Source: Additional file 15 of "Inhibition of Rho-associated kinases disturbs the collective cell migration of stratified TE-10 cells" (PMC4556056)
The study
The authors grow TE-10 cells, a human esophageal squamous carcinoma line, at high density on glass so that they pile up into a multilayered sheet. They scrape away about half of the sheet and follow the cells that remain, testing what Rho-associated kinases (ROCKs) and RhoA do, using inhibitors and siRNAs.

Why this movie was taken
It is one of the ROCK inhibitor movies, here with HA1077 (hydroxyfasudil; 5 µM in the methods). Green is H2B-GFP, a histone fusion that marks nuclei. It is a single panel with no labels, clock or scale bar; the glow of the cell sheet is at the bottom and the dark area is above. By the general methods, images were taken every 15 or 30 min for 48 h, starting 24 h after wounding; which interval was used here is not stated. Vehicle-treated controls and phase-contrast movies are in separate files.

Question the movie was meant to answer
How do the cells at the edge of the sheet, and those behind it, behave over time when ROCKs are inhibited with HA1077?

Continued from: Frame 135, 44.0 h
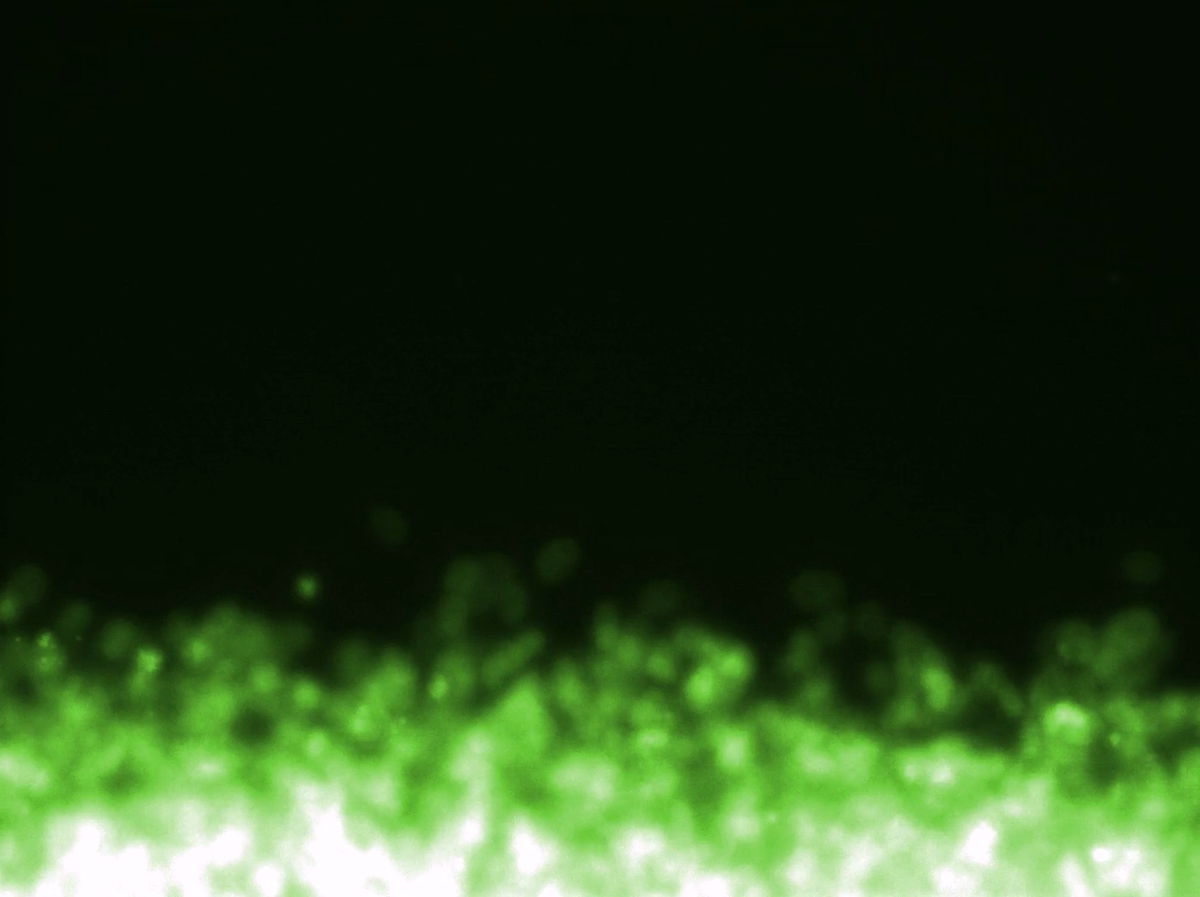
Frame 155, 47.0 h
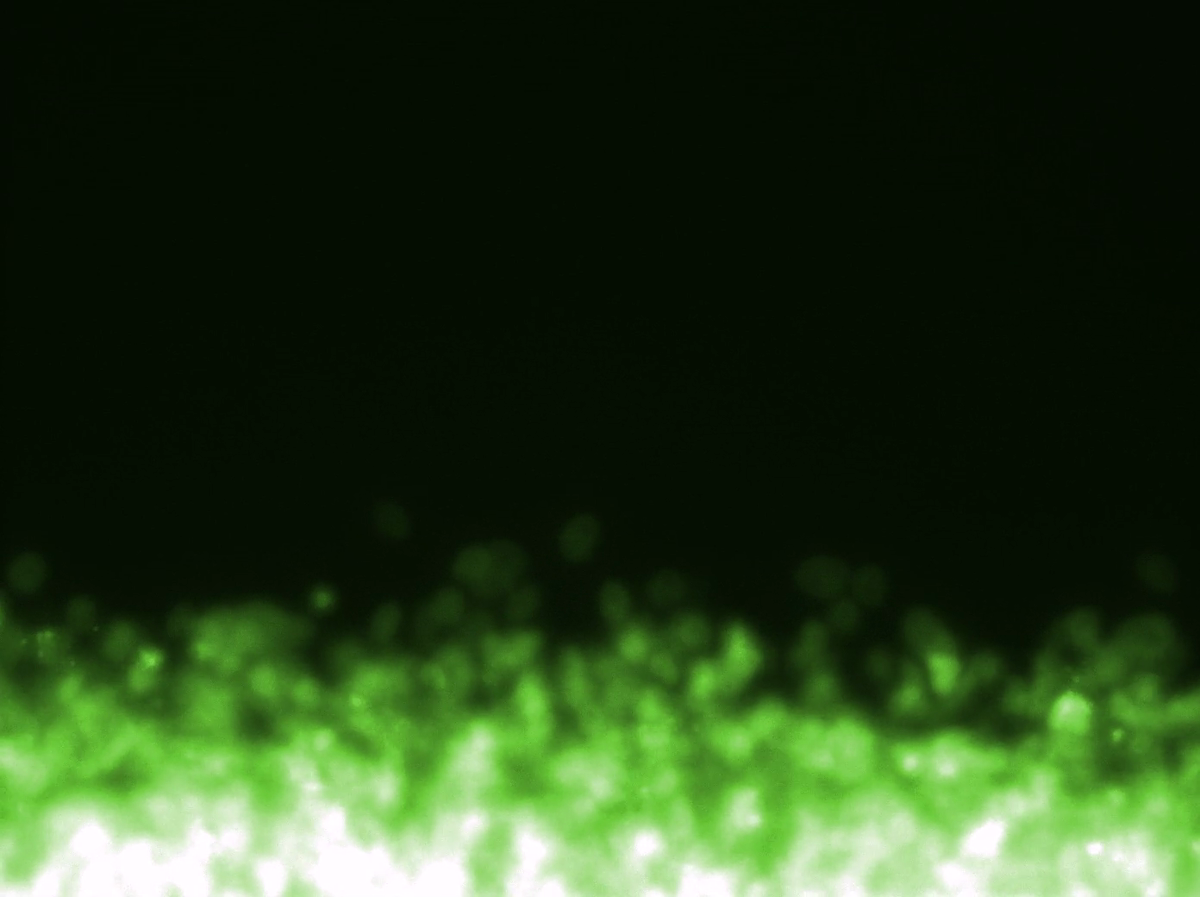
The margin is now advancing outward more clearly, carried by several dim edge cells rather than by the farthest one. The leaning member of the separated pair keeps gliding obliquely outward, by a little over half a nuclear diameter, and others behind and beside it also move outward, while deep landmarks stay almost still. This gradient argues against stage shift and shows that some edge cells can hold an outward direction for hours, so I overstated their lack of polarity. The farthest nucleus barely moves and dims, so the others are catching it up.

Beside the notch, the ring opens toward the glass as one outer nucleus moves steadily outward by about a nuclear diameter, the largest clear advance in this interval, to lie beside its neighbour. The gap is therefore probably bounded by spreading cells drawing apart, perhaps with looser junctional tension. The tilted rod-shaped nucleus is no longer distinct, so it probably reshaped or was overlapped. The nuclei stay near neighbours, without wholesale scattering, but whether HA1077 speeds or slows this advance needs the control.

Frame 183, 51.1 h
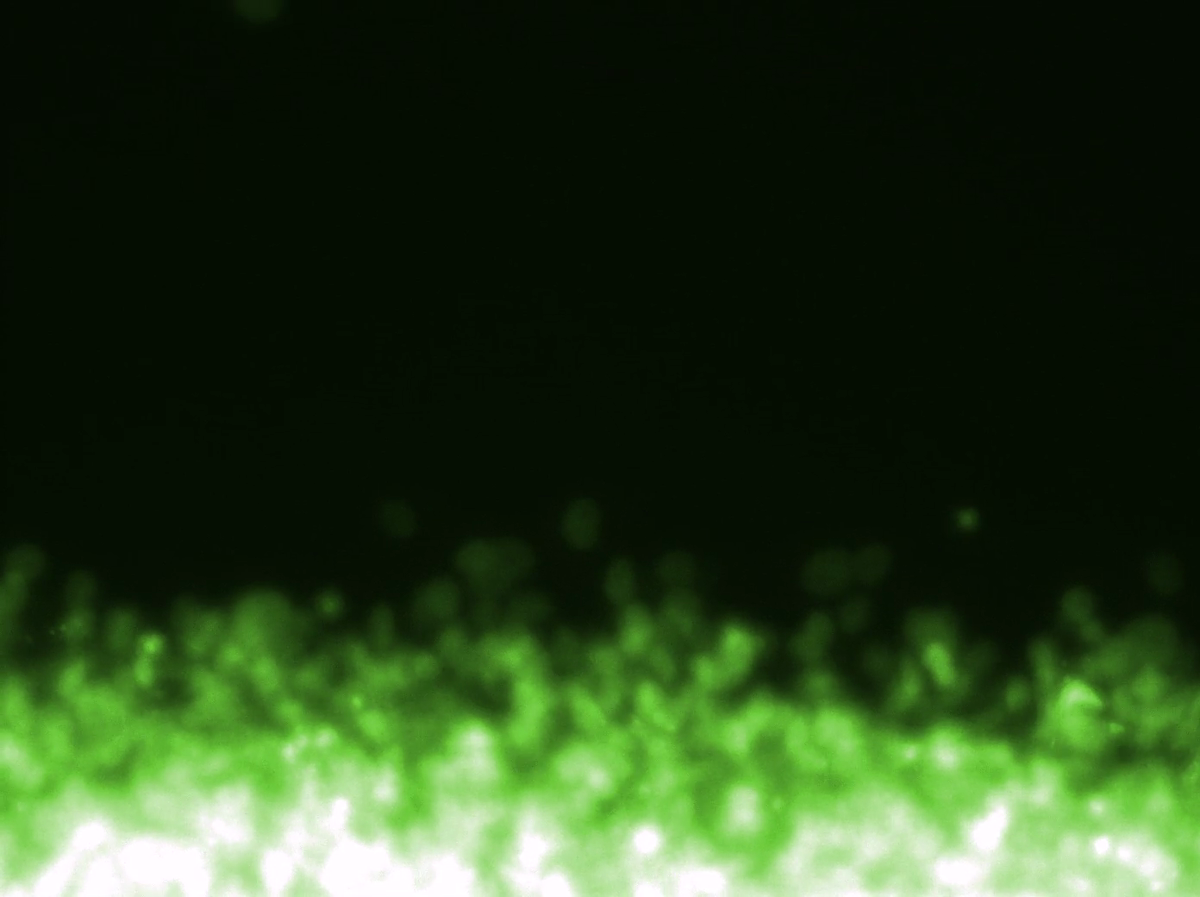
The sheet is now creeping outward along much of its margin, no longer just at a few individual edge cells. Several separate forward nuclei move toward the glass by roughly a third to half a nuclear diameter, while bright landmarks deep in the sheet stay almost still, so this is spreading rather than stage shift. The leaning nucleus continues outward but more slowly, becoming elongated along its path. The farthest nucleus again barely moves, so it still is not leading.

At one end of the margin, a second nucleus becomes distinct behind the foremost one. The bulge's dome reshapes, and nuclei behind it become easier to separate, consistent with piled cells sliding apart to feed the edge. Neighbours largely stay together, so residual adhesion probably coordinates this slow advance despite the ROCK inhibitor; its effect on speed remains unresolved without the control.

The speck appearing ahead jumps between frames and is probably debris. A larger signal at the far border of the field is too remote to have crawled from this front, and could be a floating cell or one entering from elsewhere.

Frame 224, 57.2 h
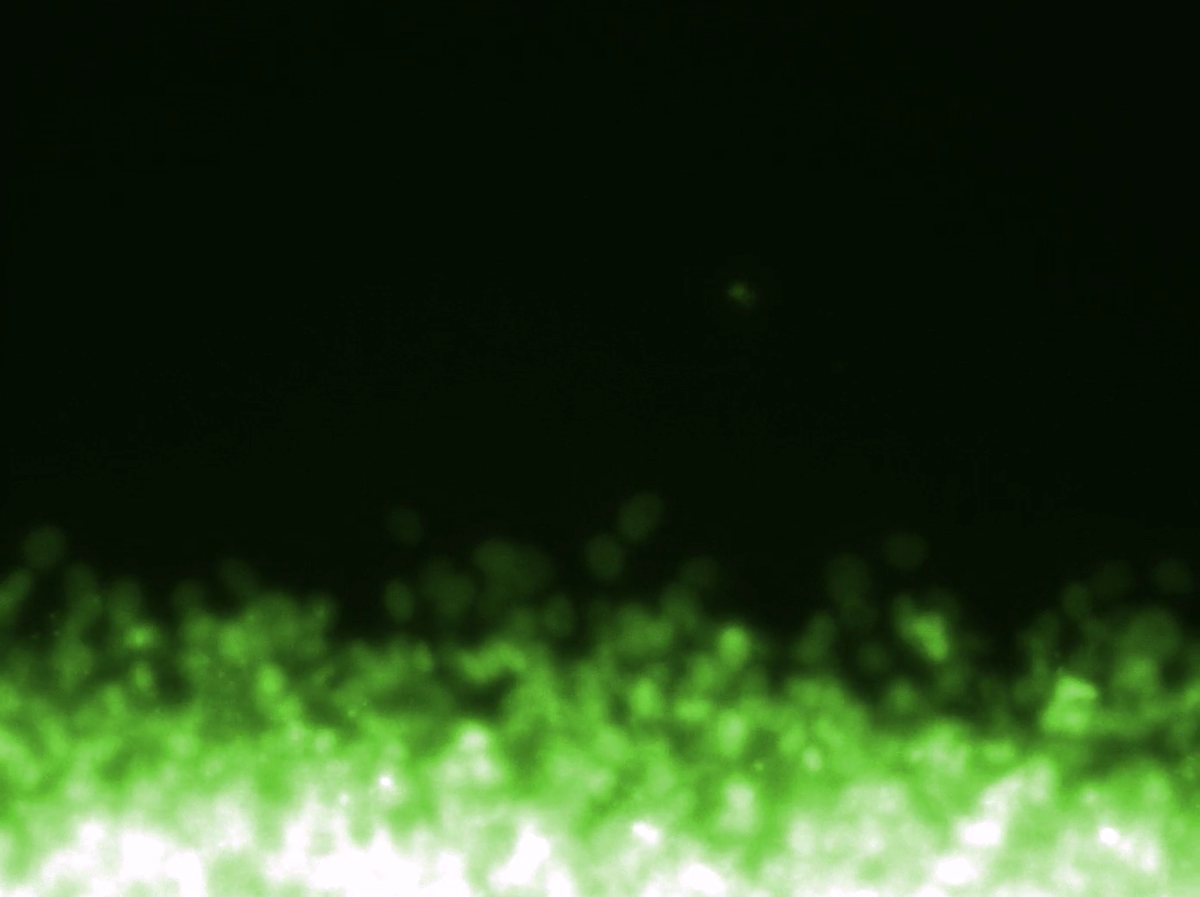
A margin cell now divides: its chromatin condenses into a short plate parallel to the front at about 55 h, then splits into two parallel bars an hour later, one nearer the glass, as expected for metaphase followed by anaphase. This is the first convincing mitosis here, and it shows that at least one cell can segregate chromosomes in HA1077; briefer bars deeper in the margin near 56 h are ambiguous. The daughters cannot be traced for long, so cytokinesis, to which ROCK can contribute, remains unproven.

The forward cells keep moving without a shared heading. The leaning nucleus turns its outward path sideways by a little more than one nuclear diameter while a cell behind moves outward and the opposite way, so they exchange lateral positions. The lobed pair farther along the margin spreads apart, its outer member gaining ground. Deep landmarks barely shift, and the thin outer margin as a whole gains about a quarter of a nuclear diameter, so slow outward creep and lateral neighbour exchange go on together.

The speck leaps outward within two hours, then lodges, confirming debris. The large remote object wanders back and forth and disappears, favouring a floating cell.

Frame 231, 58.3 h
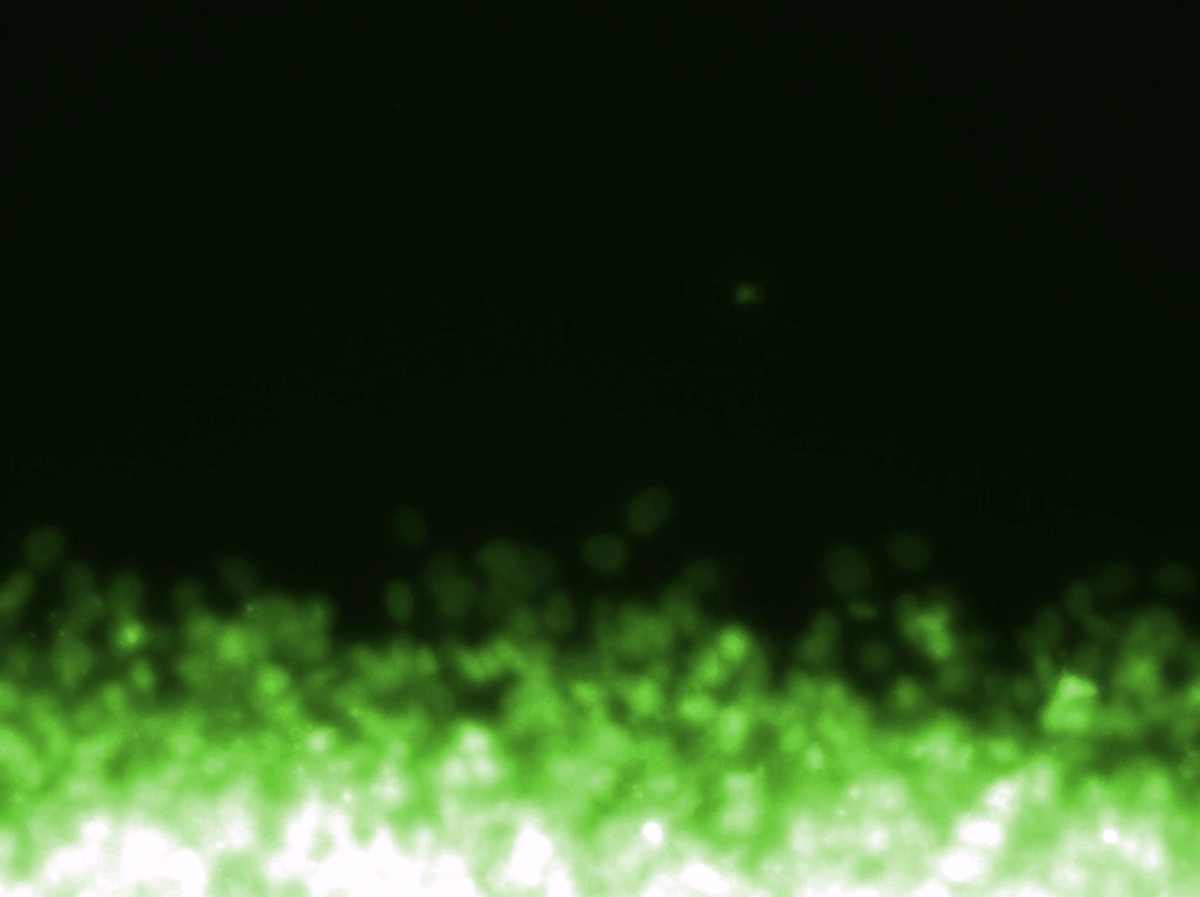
A second margin cell has probably entered mitosis. Just behind one of the forward nuclei, a dim, rounded nucleus persists until about 57.5 h, then by 57.7 h is replaced by a short, brighter bar lying nearly parallel to the front. The bar keeps its place and shape to 58.3 h. Replacement of the dim nucleus by compact chromatin in the same place fits condensation and alignment into a metaphase plate seen edge-on, while overlying debris or a pyknotic nucleus remains possible. The chromatin has not separated, so only a later anaphase would settle it. If it is mitotic, cells at the margin are still cycling under HA1077, and division may add cells to the edge as well as thinning behind it.

The rest of the margin changes little over this hour. The leading elongated nucleus creeps obliquely outward by about a quarter of its length, and its neighbour follows less. The debris speck stays lodged, apart from a small drift.

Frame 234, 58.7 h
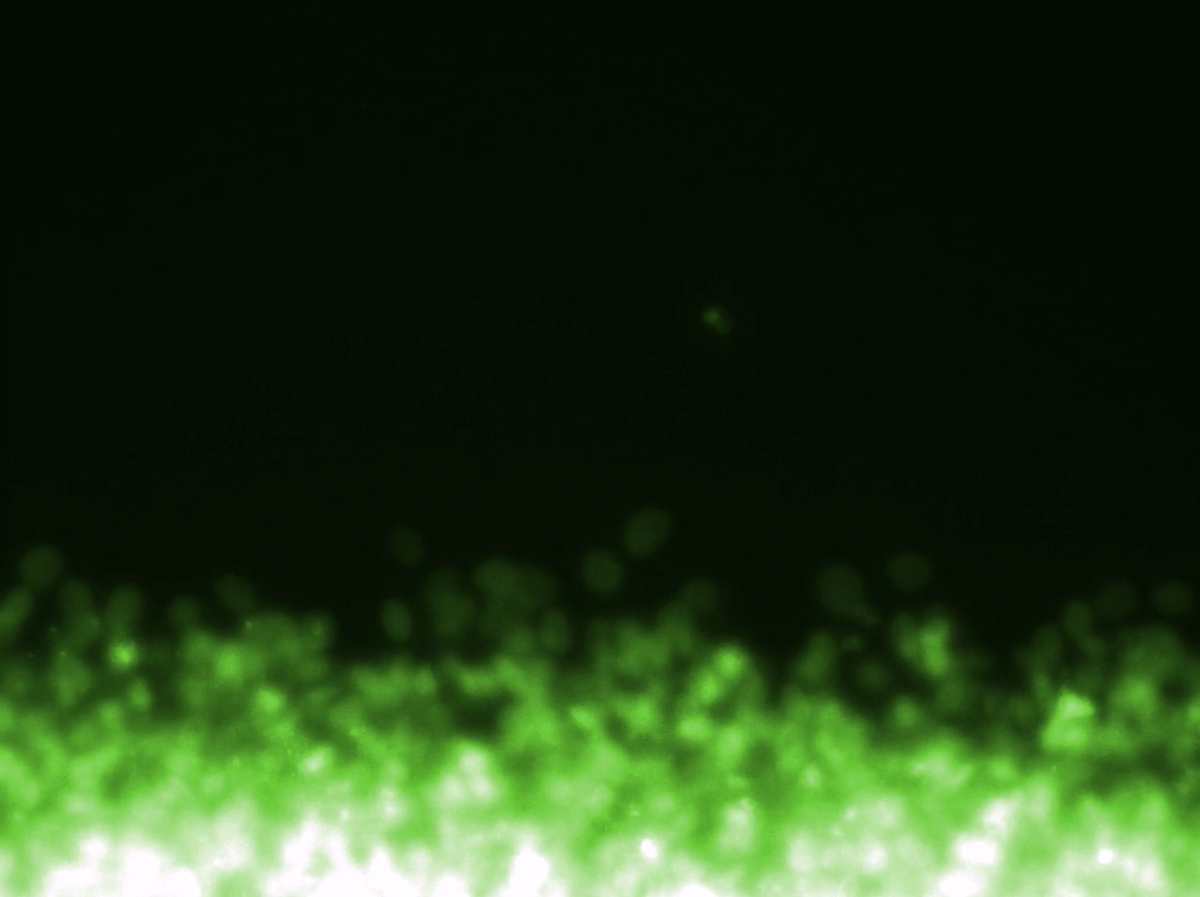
The second margin cell now enters anaphase, which settles the earlier metaphase reading and argues against debris or a pyknotic nucleus. Its single chromatin bar is replaced in the last step by two smaller, fainter bars lying roughly parallel, about two-thirds of a nuclear diameter apart and on opposite sides of the plate's expected position. Sister chromatids have therefore probably been released by cohesin cleavage and pulled apart by the spindle. The pictures before that step are essentially identical, so the speed of separation cannot be read.

As in the first mitosis, the plate lay nearly parallel to the front and the sisters separate roughly along the outward axis, placing one nearer the glass; two divisions are too few to claim orientation. Chromosome segregation continues in HA1077, but cytokinesis is again unseen.

The sheet has not retreated: edge nuclei and deep landmarks drop back together by about half a nuclear diameter, which indicates a stage shift.

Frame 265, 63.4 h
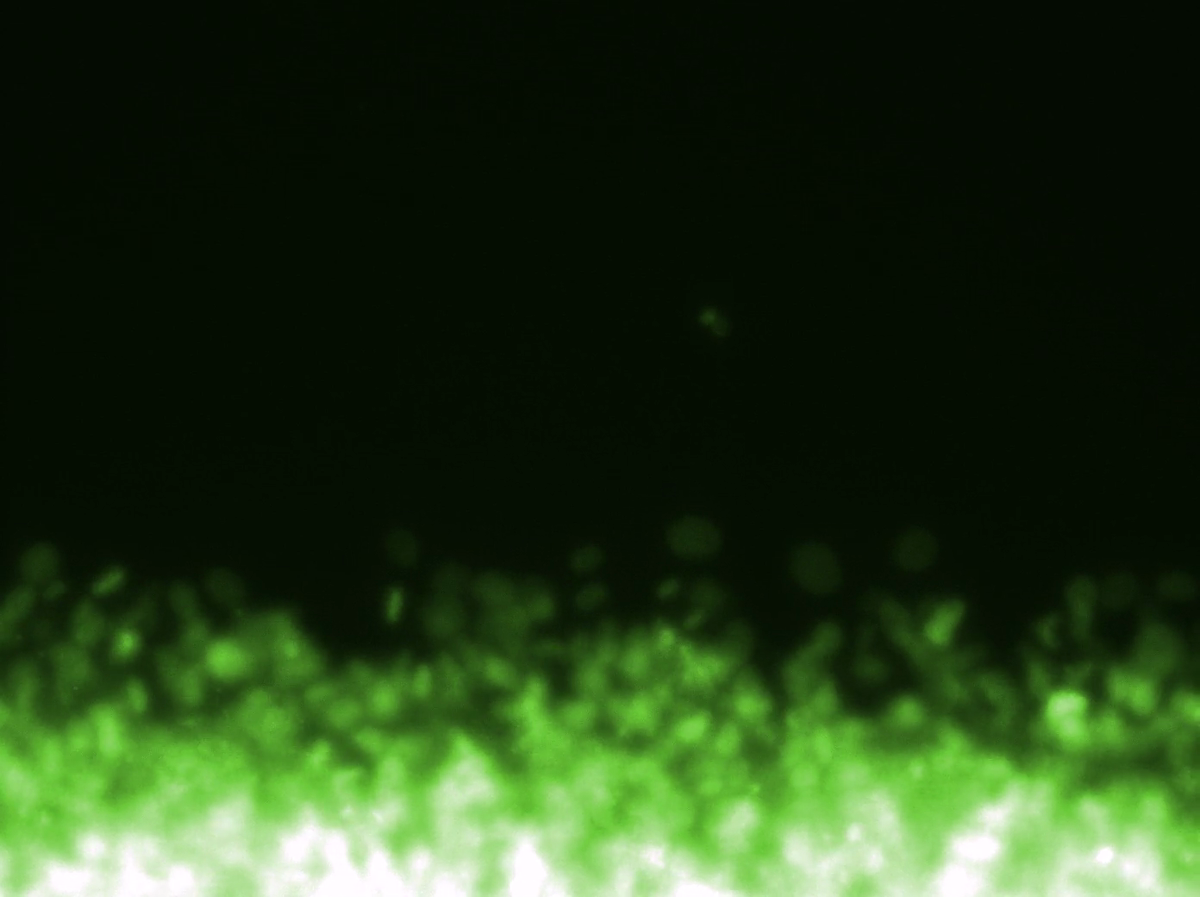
At least six margin cells now pass through mitosis within about two and a half hours. The neighbour of the leading nucleus stays round and dim until 61.0 h, condenses into a tilted metaphase plate, and by 62.9 h is replaced by two small bars that dim by 63.4 h, probably late-anaphase or telophase daughters. A nucleus beside the middle margin forms a bar and becomes paired fragments at 61.9 h that then fade, probably also sisters. A cell just behind the leading nucleus shows a plate at 62.9 h and paired bodies by 63.4 h. Near the far end of the margin a round nucleus condenses into a bar at 61.9 h, and another forms a plate from 62.9 h. Between them and the leader, a forward nucleus also becomes a plate at 62.9 h, nearly perpendicular to the front. Plate orientation therefore varies, which weakens any hint of a preferred division axis.

Release from crowding may promote this cycling, though clustering could be chance. HA1077 still permits chromosome segregation; cytokinesis remains unseen.

The leading nucleus slides sideways by about one diameter and turns lengthwise along the front, while two others gain ground outward and deep landmarks barely shift. Cells therefore keep crawling with mixed headings as division adds nuclei at the edge.

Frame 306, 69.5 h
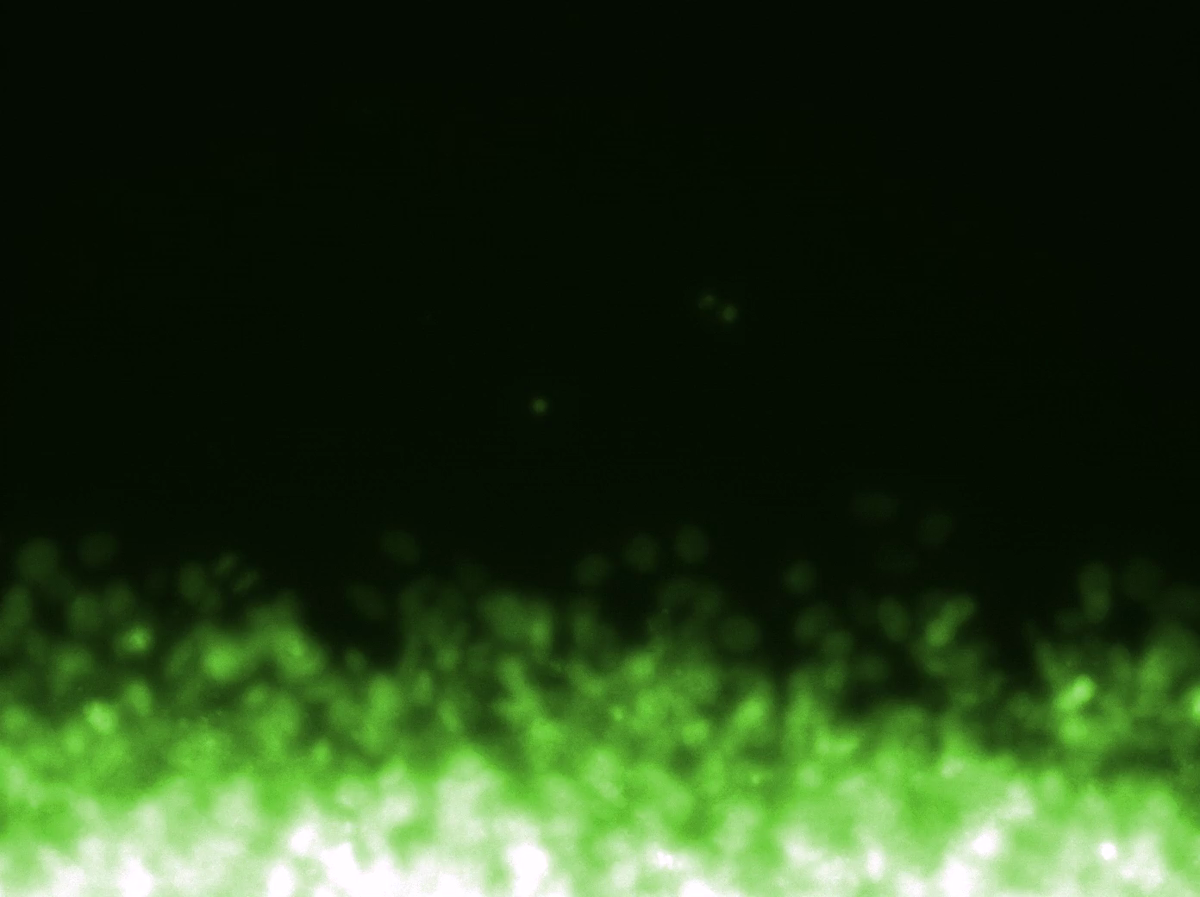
Mitosis now remakes the foremost row: the three leading forward cells all divide within about three hours. Two plates already present farther along the margin split first, at 63.8 h, one pair lying outward-inward and the other along the front. The leader's large, flat nucleus condenses by 65.4 h into a plate nearly perpendicular to the front. By 66.5 h two smaller bodies lie side by side along the margin, and they stay apart, decondensing, to 69.5 h. Its nearest forward neighbour forms a plate nearly parallel to the front at 66.5 h and the next one a steep plate at 67.4 h; by 67.9 h each has given way to two sisters. The first pair lies roughly outward-inward, the second mostly along the front, so division axis varies. Another margin cell separates its chromatin at about 66 h, and one farther along forms a plate at 68.4 h that becomes paired anaphase bars.

Daughter nuclei can now be followed, which favours completed cytokinesis under HA1077, though binucleate cells cannot be excluded without membranes. Low crowding may encourage cycling here, but chance remains possible. The new foremost nuclei are the third cell's daughters, so part of this gain reflects division and re-spreading rather than crawling; deep landmarks hold still. A new speck jumps too far in an hour to crawl, so it is probably debris.

